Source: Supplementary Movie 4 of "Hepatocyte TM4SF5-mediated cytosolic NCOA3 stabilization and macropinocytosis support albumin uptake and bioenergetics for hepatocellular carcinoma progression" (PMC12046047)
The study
The authors knock out TM4SF5 in human hepatocellular carcinoma cells (Huh7), put back an empty vector, wild-type TM4SF5 or the patient-derived mutant A132V, and test how the cells respond to nutrients such as albumin and glucose.

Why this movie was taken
It is one of a set of three comparing the edges of control, wild-type and A132V cells. This one shows a Huh7 knockout cell stably expressing A132V, on collagen I. Green is EGFP fused to the PH domain of AKT, which binds the lipid PIP3 at the plasma membrane. The view is a close-up of part of one cell's edge, single panel. Cells were imaged live at 37 °C in serum-free medium; the text says glucose-containing, immediately after albumin was added. The stated imaging is every 15 s for 20 min, but the file's frame count does not clearly match this. No clock or scale bar is visible in the two frames seen.

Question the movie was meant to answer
How do the cell edge and the green reporter there behave over time in cells carrying the A132V form?

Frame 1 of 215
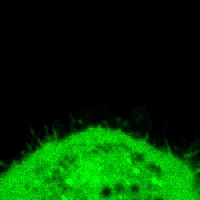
This is the margin of a Huh7 liver cancer cell gripping collagen I, with A132V as its only TM4SF5, a four-pass membrane protein. At such an edge, PI3-kinase phosphorylates PIP2 to PIP3 when receptors or integrins signal, and PTEN reverses it. PIP3 recruits AKT and activators of Rac, whose branched actin pushes out lamellipodia and ruffles; bundled actin makes filopodia. The AKT-PH reporter diffuses through the cytosol until PIP3 (or PI(3,4)P2, which it also binds) captures it at the membrane. The movie asks whether A132V cells, just given albumin, build and remodel such a PIP3-rich edge.

At the start, most reporter is still cytosolic: it fills the cell body up to a smooth, convex margin with no distinct rim, so there is no strong PIP3 enrichment there, although a high cytosolic pool could hide a modest one. The edge is not bare. Fine spikes, probably filopodia or retraction fibres, radiate from it, and faint, patchy membrane lies beyond the crest, perhaps a thin lamella or ruffle; being thin, these would look dim even if they carried PIP3. Inside, round compartments exclude the reporter, probably vacuoles or lipid droplets, while a few concentrated spots could be PIP3-bearing endosomes or reporter aggregates. One frame cannot say whether the edge is advancing or retracting.

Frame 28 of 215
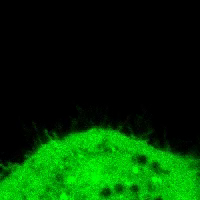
The A132V cell is remodelling the fringe of its edge without advancing as a whole: the convex crest holds its position while thin protrusions turn over around it. In the cluster on one shoulder, the outermost spike fades, its neighbours shorten and tilt, and a fainter, slanted spike then stands in its place. Near the crest a short projection rises, shortens and is gone by the next displayed image. Each distinct image is held for six frames, so this protrusion was caught in only two images. Such turnover fits filopodia or small ruffles driven by actin assembly and disassembly better than passive retraction fibres, although thin structures can also leave the focal plane.

The flanks change more. On the side away from the spike cluster, reporter-filled cytoplasm gradually occupies a former gap, so the margin moves outward there by about half the width of one of the large internal compartments, probably by local spreading or by thickening of an existing lamella. On the opposite flank, a faint fold now borders a dark gap.

No PIP3 rim emerges, so these movements occur without detectable reporter recruitment. Several concentrated internal spots barely move, making freely travelling endosomes less likely.

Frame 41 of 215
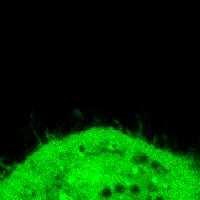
The A132V cell keeps probing with fine protrusions while the crest of its margin holds still. On the shoulder bearing the spike cluster, one spike now reaches farther out, and a long, thin spike stands past the crest where there had been only diffuse signal and a slanted stub. Such lengthening favours filopodia built by actin polymerisation over retraction fibres, although a filament tilting into focus would look similar. Beyond the crest, faint membrane gives way to a small isolated patch, perhaps the top of a ruffle or a spike tip. The flank that had spread now begins to give back some of its gain, so that spreading was not a stable advance.

Behind the crest, a small round compartment newly excludes the reporter, while the broken dark band that has run parallel to the edge since the start gathers into a clearer slit. They could be a vacuole and a flattened organelle or membrane fold shifting into focus; albumin uptake cannot be inferred. Still no PIP3 rim forms.

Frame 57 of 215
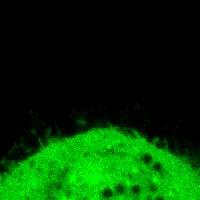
The A132V cell is now pulling in or folding down its longest protrusions while the crest of its margin stays put. The isolated patch beyond the crest moves toward the cell body at each successive change. This centripetal path fits a ruffle or protrusion tip carried back by retrograde actin flow better than a fixed spike tip. The long spike past the crest disappears first; a thicker slanted projection appears nearby, shortens, and ends as a low flap separated from the margin by a narrow gap. On the shoulder beside it, two short spikes thicken and lean together over a dark gap, then remain as hooked stubs around it. The tall spikes on the other shoulder also give way to stubs, while faint loops of membrane appear farther down that flank.

The flank that spread earlier keeps drawing back, so protrusion and withdrawal give no lasting advance. The paired spikes, loops and flaps could enclose fluid as macropinosomes, but none is seen sealing or moving inward. The small round compartment behind the crest shifts slightly inward and then fades, probably leaving focus. The reporter still forms no continuous rim; brighter flaps may simply be folded membrane or trapped cytosol.

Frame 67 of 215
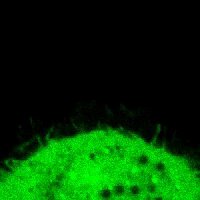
The A132V cell is extending filopodia again after the withdrawal phase, while its main margin still does not advance. On the shoulder away from the original spike cluster, a short hooked stub straightens and then lengthens in two steps into a slender spike rooted at the margin. This stepwise growth fits actin polymerising at the tip, although some of the gain could be the spike tilting into focus. Spikes on the opposite shoulder also sharpen, one leaning outward.

Ruffle membrane is meanwhile being reorganised. The patch drifting in from beyond the crest disappears, a thin spike stands near its site, and the gap beneath the low flap narrows as the flap settles against the margin. On the far flank, membrane outlines a clearer small loop, a possible macropinocytic cup, though no sealing is seen.

Behind the crest, a small reporter-free compartment is distinct again, which supports focal drift rather than loss if it is the same one. The margin still lacks a PIP3 rim; the spikes' visibility alone does not show enrichment.

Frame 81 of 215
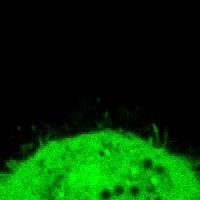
The A132V cell is bending and rebuilding its filopodia while the main margin still stays in place. On the shoulder away from the original spike cluster, the tall spike first breaks into an upper segment and a basal stub, then reappears tilted the opposite way, with a second spike lengthening beside it. A flexible actin bundle swinging through the focal plane fits this, though a new filopodium replacing the old one is possible. Small spots now lie beyond the other shoulder and the crest, probably tips of raised protrusions cut across by the focal plane.

On the far flank, the small loop I called a possible macropinocytic cup fills into a flap. No vesicle is seen leaving it, which favours a collapsing ruffle.

Inside, two large reporter-free compartments near the spikes shift slightly inward while deeper ones stay put, suggesting local cytoplasmic movement. A smaller compartment, possibly the earlier one relocated, lies beside a brighter spot; contact or fusion cannot be inferred. Still no PIP3 rim appears.

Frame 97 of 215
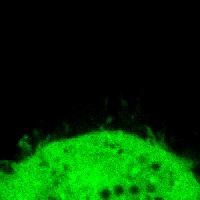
The A132V cell is converting some of its spikes into folded ruffle membrane while its cell body slowly changes outline: the crest stays near its place, but the flank that spread earlier draws back, reopening a dark notch, and the shoulder beneath the tall spikes thickens slightly outward. On the original spike shoulder, isolated spots give way to a curved projection and then a broader, convoluted flap nearer the cell. This supports my reading that the spots were tips of raised protrusions, now probably bending over or being drawn back by actin flow. The tall spike on the other shoulder shortens and thickens at its base as its neighbour fades. Beyond the crest, a patch again drifts inward, while a thin slanted spike appears and vanishes, so probing continues.

On the far flank, the flap now borders a dark pocket, so its earlier filling was not a final collapse. The pocket could be a macropinocytic cup, but no sealing is visible.

Near the spikes, the two large reporter-free compartments fade and only one becomes sharp again; deeper ones stay sharp, favouring local vertical movement over general focal drift. The bright spot disappears without the adjacent compartment changing, offering no support for fusion. Still no PIP3 rim forms.

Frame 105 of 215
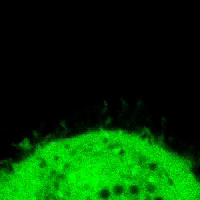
The A132V cell is still reshaping the membrane around a nearly stationary margin, in what looks like one step between displayed images. On the original spike shoulder, the convoluted flap becomes more compact and a thin spike now points outward from it, so protrusion resumes from folded membrane. On the other shoulder, the shortened spike becomes an arch over a small dark gap, probably a bending filopodium or a ruffle fold, while a separate tip appears farther out. Beyond the crest, three distal tips stand in a row. They keep nearly the same positions as before, as does the patch below them, so inward flow is not carrying everything back. Farther down this flank, faint membrane thins slightly.

Behind the crest, a bright spot is again visible beside the small compartment. Its earlier disappearance was therefore more likely movement out of focus than loss, if it is the same one; its identity and any fusion remain unresolved. The far-flank pocket stays unsealed, and no PIP3 rim appears.

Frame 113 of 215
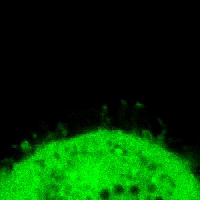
The A132V cell keeps the crest of its margin in place while its filopodia sway and bend, again in one step between displayed images. Beyond the crest, the nearest of the three distal tips now joins the patch beneath it in a faint column reaching the margin. On the adjoining shoulder, the "separate" tip likewise connects to a bent, rooted spike. Some apparently isolated spots were therefore probably parts of continuous filopodia weaving through the focal plane, which weakens my reading of such patches as ruffle membrane. The farthest tip becomes a short crosswise bar, probably a tip folding over; its added brightness could be that geometry rather than PIP3.

On the original spike shoulder, the flap rounds up and its outward spike is reduced to a detached spot, while a neighbouring projection broadens closer to the margin, consistent with withdrawal. The arch keeps its outline but its gap partly fills with signal. No vesicle leaves it, so a fold turning through the focal plane fits, although a shallow cup is not excluded.

Several compartments near the margin blur while the deeper ones stay sharp, fitting local vertical movement. No PIP3 rim appears.

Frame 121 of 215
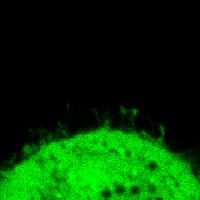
The A132V cell is drawing some filopodia back while extending others, over two displayed steps, so its main margin again makes no net advance. The two farthest tips beyond the crest, nearly stationary earlier, now both move toward the cell and closer together. A faint stalk links the outer one to the margin, supporting a rooted filopodium rather than detached ruffle membrane. Retrograde actin flow could pull both in, but bending shafts would look similar. The neighbouring column shrinks to a stub, with a thin slanted filament beside it.

On the adjoining shoulder, the bent spike becomes more upright and distinct, while the low fold beside it flattens against the margin. On the original spike shoulder, a faint distal tip appears and grows clearer, and the rounded flap spreads into looser membrane, so probing resumes there.

The large compartment near the margin sharpens again as deeper ones stay put, supporting local vertical movement. Still no PIP3 rim appears; brighter tips may reflect overlapping or folded membrane.

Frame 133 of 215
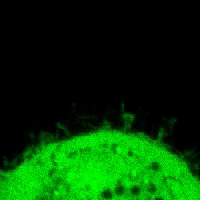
The A132V cell is gathering two neighbouring filopodia beyond the crest into one structure, then extending a fresh spike from it, while its main margin still holds position. In the first of two displayed steps, the two approaching tips join as a wedge tapering to a stalk. In the second, the stalk thickens and meets the margin, and a thin spike stands up from the wedge's outer corner. The filopodia may be adhering side by side, or a small actin-driven veil may be spreading between them; overlap of bending shafts would look similar. The rooted stalk strengthens my reading of these tips as attached protrusions.

The stub at the crest sinks into a low mound. On the adjoining shoulder, the upright spike shortens as a tip appears farther out, and on the original spike shoulder a bent filopodium sharpens, so turnover continues.

Behind the crest, the bright spot and adjacent compartment separate slightly, giving no sign of fusion. The wedge stays dimmer than the cytosol, and no PIP3 rim appears.

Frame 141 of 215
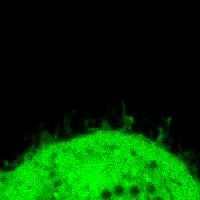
The A132V cell is drawing the wedge of joined filopodia back toward its stationary margin while the spike on its outer corner persists and reaches slightly farther out, all in one displayed step. The wedge sits lower on a broader base, so much of the spike's gain in visible length comes from its base sinking. Rearward actin flow with continued tip assembly would explain this, though tilting could too.

Other protrusions also shift inward. The faint line of membrane beyond the crest gives way to a small hook nearer the cell with a low flap beneath, probably a ruffle folding back. On the original spike shoulder, the bent filopodium gives way to a faint upright column and the distal tip lies closer. On the other shoulder, the outer tip swings toward the rooted spike and sharpens.

The small compartment moves farther from the bright spot, further weakening the case for fusion. Deeper compartments hardly move, and no PIP3 rim appears.

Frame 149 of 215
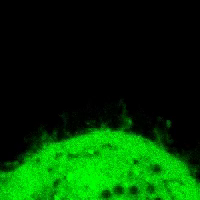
The A132V cell continues to draw in and bend protrusions around a stationary margin, in one displayed step. The wedge beyond the crest narrows to a hooked stalk while its spike stays at nearly the same reach but becomes fainter and kinked. That fits a veil thinning between filopodia, or two filopodia twisting together; it no longer looks like simple sinking into the margin. The neighbouring hook fades toward the margin, continuing ruffle withdrawal.

On the adjoining shoulder, the compact rooted spike spreads into a diffuse, tilted fold and the outer tip rounds into a spot, probably a bent or raised shaft cut by the focal plane. On the original spike shoulder, the upright column thins but reaches farther, so probing persists.

Inside, two compartments near the margin shift inward while the deeper row barely moves, consistent with local cytoplasmic flow. A reporter-free slit appears parallel to the edge beside a bright spot, perhaps a flattened organelle or membrane fold; uptake cannot be inferred. No PIP3 rim appears.

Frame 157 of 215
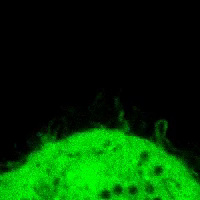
The A132V cell folds protruding membrane on the shoulder adjoining the crest into a rooted loop, while its main margin stays put. In one displayed step, the tilted fold and outer spot give way to a continuous arch around a dark lumen; in the next, the loop narrows and its sides draw together. The arch spans their former positions, supporting my reading of the spot as part of a larger structure cut by the focal plane. A cup-shaped ruffle in section or two filopodia joined at their tips would fit; a cytosol-filled bleb would not. Narrowing could be early macropinocytic closure or simple rotation, and nothing moves inward.

Beyond the crest, a slanted filament appears and then sinks to a low flap, while the tall spike tilts and its hook fades.

Beneath the looped shoulder, a reporter-free compartment emerges from a faint shadow, probably rising into focus; nothing links it to the loop. The loop's membrane is outlined but much dimmer than the cytosol, so PIP3 enrichment there remains unproven, and no PIP3 rim forms along the margin.

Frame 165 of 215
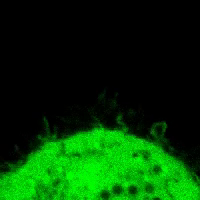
The A132V cell opens its membrane loop instead of sealing it: in one displayed step the loop drops closer to the margin, widens and leans, and its dark lumen broadens. This weakens my suggestion of early macropinocytic closure and favours a cup-shaped ruffle, or joined filopodia, rotating or relaxing as they are drawn in.

On the original spike shoulder, a slender filopodium now stands sharply where faint, looser membrane had been, with a shorter one beside it, probably from renewed actin polymerisation or tilting into focus. Beyond the crest, the tall spike breaks into a curled basal stub and faint distal fragments, fitting a shaft that buckles through the focal plane or partly withdraws. The crest itself gains only a low mound, with no net advance.

Beneath the loop, the compartment with a shadowy tail now appears as two adjacent compartments, which could be neighbours shifting into focus; fission cannot be inferred. The slit behind the crest lengthens, while the deeper row stays in place. Still no PIP3 rim appears.

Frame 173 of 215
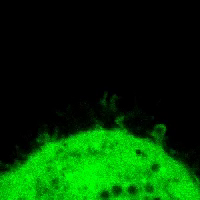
The A132V cell is folding its open loop into a hooded flap on a thick stalk, in one displayed step. The lumen narrows and fills with faint signal while the base broadens, yet the structure stays rooted and no vesicle moves inward. A cup-shaped ruffle turning so that its wall crosses the focal plane fits better than macropinocytic sealing; its brighter cap could be doubled membrane rather than PIP3.

On the original spike shoulder, the slender filopodium gives way to a low, diffuse mound, so it has withdrawn, folded or left focus. Beyond the crest, the faint fragments sharpen into two side-by-side shafts, so they are probably separate filopodia rather than pieces of one buckled spike, as I had suggested. The basal stub curls into a hook, and the crest mound shrinks.

Beneath the loop, one of the paired compartments sharpens as its partner fades, favouring independent vertical movement over fission. The deeper row and main margin hold still, and no PIP3 rim appears.

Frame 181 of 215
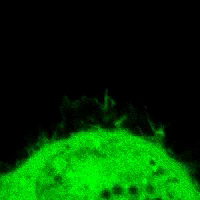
The A132V cell spreads a thin membrane veil beyond the crest while its main margin stays in place, in two displayed steps. Faint fragments first join into a band; the band then reaches farther out, meets the tall shaft and gains a faint side running down toward the original spike shoulder. A broad ruffle, or actin-driven membrane spanning several filopodia, fits. It partly encloses a dark space, but nothing shows sealing.

On the adjoining shoulder, the hooded flap loses its lumen, compacts and sinks to a low mound as a long, thin filopodium slants out. With no vesicle seen moving inward, ruffle collapse and renewed actin protrusion fit better than macropinocytosis.

Beneath it, the sharp compartment gives way to one at its partner's former site, then to one farther along the margin. Either one compartment is travelling sideways or neighbours are trading focus, so my vertical-movement explanation is less secure. The deeper row holds still, and the margin gains no PIP3 rim.

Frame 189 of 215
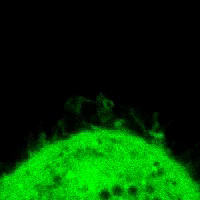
The A132V cell breaks up its broad veil beyond the crest, folding it into two flaps in one displayed step while its main margin stays put. One flap remains at the veil's end nearest the original spike shoulder. The other gathers around the tall shaft, which shortens as a small ring with a dark centre forms beside it; only a thin strand still joins them. A ruffle buckling as its actin support is lost or reorganised fits. The ring could be a macropinocytic cup in section, but it stays distal and nothing moves inward.

On the adjoining shoulder, the slanting filopodium leans toward the crest and can be traced farther out, while a shorter one now rises from the flattened mound. The slanted stub at the crest rounds up, probably by folding.

Beneath that shoulder, the small compartment shifts slightly toward the flank past a nearly stationary bright spot, which supports short-range sideways movement without excluding focus changes. The deeper row holds still, and no PIP3 rim appears.

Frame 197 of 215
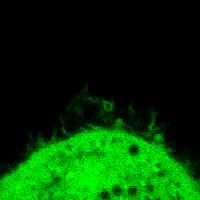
The A132V cell brings a large, round, reporter-free compartment into view just behind the margin, between the crest and the adjoining shoulder, in one displayed step. It appears at full size, over a faint shadow, while the deeper row stays sharp. That favours a vacuole or lipid droplet rising locally into focus, although a macropinosome arriving from above or below the plane is possible. No cup is seen sealing there, and the compartment carries no reporter rim; in other cells, new macropinosomes often carry PIP3 briefly.

Beyond the crest, the small ring rounds up around its dark centre but stays distal and tethered to the neighbouring flap by a strand. It could be a curled ruffle, a cup or a filopodial loop in section. That flap sends out a pointed spike, so protrusion resumes from folded membrane. On the adjoining shoulder, the slanting filopodium is reduced to a faint fragment, the shorter one lengthens and bends, and the mound rounds into a knob. The main margin neither advances nor gains a PIP3 rim.

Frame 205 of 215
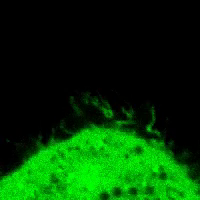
The A132V cell is drawing the distal ring toward its stationary margin over two displayed steps while reshaping the membrane around it. As the ring moves inward its dark lumen shrinks, and a slanted shaft becomes continuous with it, favouring a curled filopodium or filopodial loop over an isolated cup. Retrograde actin flow could carry it, but it remains outside the cell body, so this is not internalisation.

At the crest, the rounded stub spreads into a flap and then a crosswise bar over a dark slit, probably a ruffle folding over. No sealing is visible. On the adjoining shoulder, the knob disappears while the bent filopodium gains a brighter base with a foot along the margin; folding could explain that brightness without PIP3. Spikes on the original shoulder become lower and fainter.

The large compartment becomes smaller and fainter, then shifts toward the flank, consistent with passage through focus though shrinkage is possible; this gives no support for a newly formed macropinosome. The slit behind the crest breaks into small dark spots. Still no PIP3 rim appears.

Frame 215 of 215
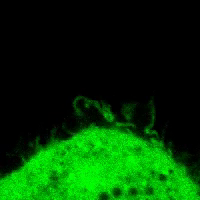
The A132V cell ends the movie with its ruffling strongest, in one more displayed step: membrane signal beyond the crest is now about four times its starting level, while the cytosolic signal is almost unchanged. Beyond the crest, separate shafts now form a continuous arch running into the former ring, which elongates into a club as its lumen brightens. This supports a curled filopodium or the rim of a ruffle crossing the focal plane, and weakens my reading of the shafts as separate filopodia; in other cells filopodia twist, buckle and coil [PMC8960877]. Next to it, forked fragments become a faint triangular sheet, probably a small actin-driven veil seen face-on. The adjoining filopodium reaches farther out while its base dims and its foot folds, so the earlier brightness there was more likely geometry than PIP3. Short spikes sharpen on the original shoulder.

Behind the margin, the large compartment almost fades while the deeper row stays sharp, again fitting local movement out of focus.

Across the movie, the crest of the cell body stays in place while the flank that first spread has drawn back by about one compartment width. The fringe grows from sparse spikes to folds, arches and veils, with no PIP3 rim along the cell body or visible macropinosome sealing. In macrophages, ruffling resumes under PI3-kinase inhibition whereas sealing fails [PMC8355319], so ruffling alone does not prove PI3-kinase activity here. Whether A132V causes this behaviour cannot be told from one cell.

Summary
A cell edge balances actin-driven protrusion against withdrawal. PI3-kinase can promote protrusion by making PIP3, which the AKT-PH reporter would mark by leaving the cytosol for the membrane. This A132V cell keeps the crest of its cell body almost stationary while rebuilding the thin fringe beyond it. At frame 1, fine spikes stand mainly on one shoulder. By frame 81, upright filopodia stand on the other shoulder, and by frame 133 a wedge with an outer spike rises beyond the crest. Loops and folds follow (frames 151–173), then a transient veil (frame 181) and finally arches and a faint sheet (frame 215). The fringe thus grows: membrane signal beyond the crest dips slightly by frame 31, rises unevenly, then climbs after frame 165 to about four times its starting level, while the cytosolic signal stays within about 10%. The cell body reshapes slowly too. The flank away from the first spikes spreads until about frame 31, then draws back by about the width of one deep compartment, as the shoulder beside the crest bulges slightly. No loop visibly seals into a macropinosome.

Times are given as frames because no clock is visible. The file holds 36 distinct images, each shown for six frames. They would span about 9 min at 15-s intervals, or lie about 34 s apart if they span 20 min, so rates cannot be assigned.

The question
Partly answered. In this cell, the edge ruffles persistently and increasingly without lasting advance of the cell body (compare frames 1, 81, 133, 173 and 215). The reporter never forms a continuous rim along the cell body; averaged around the edge, a rim about 10% brighter than the cytosol should have shown. It does outline spikes, loops and folds, whose brightest parts rise from about a third to about two thirds of the cytosolic signal. Because these structures are thin, that could reflect reporter on their membrane, but doubled membrane, trapped cytosol or better focus would look similar.

Local PIP3 is therefore neither shown nor excluded, and there is no pre-albumin baseline or membrane reference. In the companion movies, the control cell has a broad, smooth lamella with few ruffles, while the wild-type cell, like this one, throws up many changing folds. That suggests A132V supports ruffling as wild type does, but each movie shows part of one cell, and the edges differ in shape and brightness from the start. Replicate cells are needed.

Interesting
First, simple spikes give way to larger loops, arches and sheets beyond the crest (frames 1, 133, 173, 215). Actin may shift from bundled toward branched assembly, perhaps as a delayed response to albumin. Confidence is high that the fringe signal grows, moderate for the shapes and low for the cause, since the fringe may also have risen into focus. Imaging LifeAct and a membrane dye in z-stacks, with and without albumin and with Arp2/3 or formin inhibition, would test it.

Second, deep reporter-free compartments persist in a row while those near the margin come and go (frames 81–215). These could be different organelles, or one kind held differently by the cytoskeleton. Confidence is high for the contrast, low for identity. Lipid-droplet and lysosome dyes plus fluorescent albumin or dextran would distinguish them.

Third, the flank that spread first (frames 1–31) later retracts while membrane builds up beyond the crest (frames 165–215). The cell could be moving actin or membrane from spreading to ruffling, or the two may be independent. Confidence is moderate for the retreat, which lies at the edge of the view, and low for a link. Wider views with an adhesion marker, measuring both in many cells, would test it.

